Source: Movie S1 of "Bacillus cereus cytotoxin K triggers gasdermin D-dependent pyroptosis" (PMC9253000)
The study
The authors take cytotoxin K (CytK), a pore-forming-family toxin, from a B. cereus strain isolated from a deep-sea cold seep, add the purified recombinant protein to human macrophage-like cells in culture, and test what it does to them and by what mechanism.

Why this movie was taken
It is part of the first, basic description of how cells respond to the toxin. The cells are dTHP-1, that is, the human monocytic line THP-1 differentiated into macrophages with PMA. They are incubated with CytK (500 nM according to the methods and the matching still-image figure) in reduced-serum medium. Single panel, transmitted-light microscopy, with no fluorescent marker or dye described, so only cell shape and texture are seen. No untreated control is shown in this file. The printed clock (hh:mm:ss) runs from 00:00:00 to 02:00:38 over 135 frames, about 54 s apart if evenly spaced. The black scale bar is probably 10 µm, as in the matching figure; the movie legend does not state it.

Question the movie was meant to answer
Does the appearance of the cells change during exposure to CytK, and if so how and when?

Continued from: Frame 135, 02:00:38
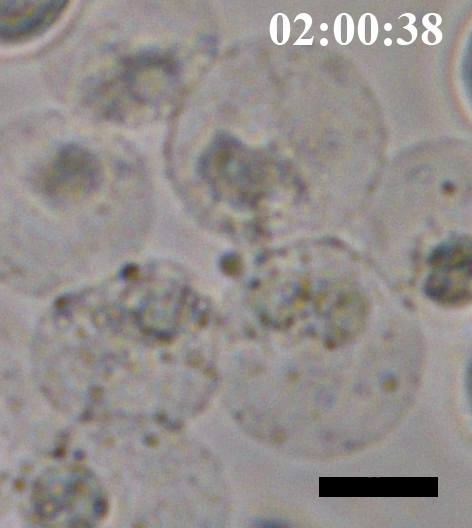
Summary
A macrophage resists swelling by keeping ions out, pumping back those that leak in, and holding its membrane on a contractile cortex. CytK probably defeats this by opening pores, so that water follows ions inward. At clock zero the clustered cells are compact and dense. Over the first half hour they ruffle, lose corners and round up (17:47), and only one widens slightly.

From about 32–33 minutes the cells swell one after another, each becoming pale and wide with a sharply outlined nucleus. By 39:03 the smooth round, top and central cells and two neighbours at the margins have ballooned. The granular neighbour and the lowest cell follow by 45:10. The granule-rimmed cell deforms from about 48 minutes and swells around 59–61. The ballooned outlines then hold to 02:00:38, with granules drifting inside. The nuclei do the opposite: the central nucleus shrinks steadily, from about 9.0 µm across at 36:58 to 7.0 µm at 59:40 and 5.5 µm at 01:37:49.

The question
The movie answers the descriptive question clearly: cell appearance changes strongly during exposure. The sequence runs from intact cells (00:00:00), through early rounding (17:47), to staggered swelling and clearing (39:03, 59:40) and lasting enclosed ballooning (02:00:38). The main onset is 32–61 minutes, and the final transitions often take only minutes.

It answers only partly whether CytK is responsible and whether the cells die. No untreated control excludes effects of medium or imaging, and no dye tests permeability. Swelling without obvious bursting fits lytic death, including pyroptosis, but shape cannot separate direct CytK pores from host gasdermin pores. Early ruffling is the least specific change; one clear lobe was already present at clock zero.

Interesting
1. Touching macrophages swell up to half an hour apart, and cells at the field's edge stay dark, haloed and motile at two hours. Cells may differ in toxin binding, repair or differentiation. I am confident of the asynchrony, unsure of the cause. Labelled CytK, calcium imaging and a differentiation marker in the same cells would test it.

2. Ballooned cells keep wandering granules inside a steady outline for about an hour or more. Pores may pass ions and perhaps proteins while membrane retains organelles, as shown for pyroptotic corpses (PMC10611922), and the cytoskeletal mesh may be lost. Retention is fairly sure; pore size is unknown. Pyroptotic macrophages shrink again once they rupture (PMC6294780); these do not visibly, so bulk rupture may not have occurred. Graded dextrans, osmoprotectants, LDH release, particle tracking and gasdermin D-deficient cells would help.

3. Nuclei shrink while their cells stay enlarged. The smooth round cell's nucleus narrows by about a quarter within twenty minutes, the top cell's by nearly a third in ten, and the central one by almost 40% in an hour. Chromatin condensation or protein loss could be the cause; nuclear condensation accompanies membrane failure in pyroptosis (PMC6294780). I am fairly sure of the shrinkage, less of its cause, and late values are affected by focus. Three-dimensional imaging with DNA, lamin and nucleolar labels, plus a permeability dye, would separate these from rotation.

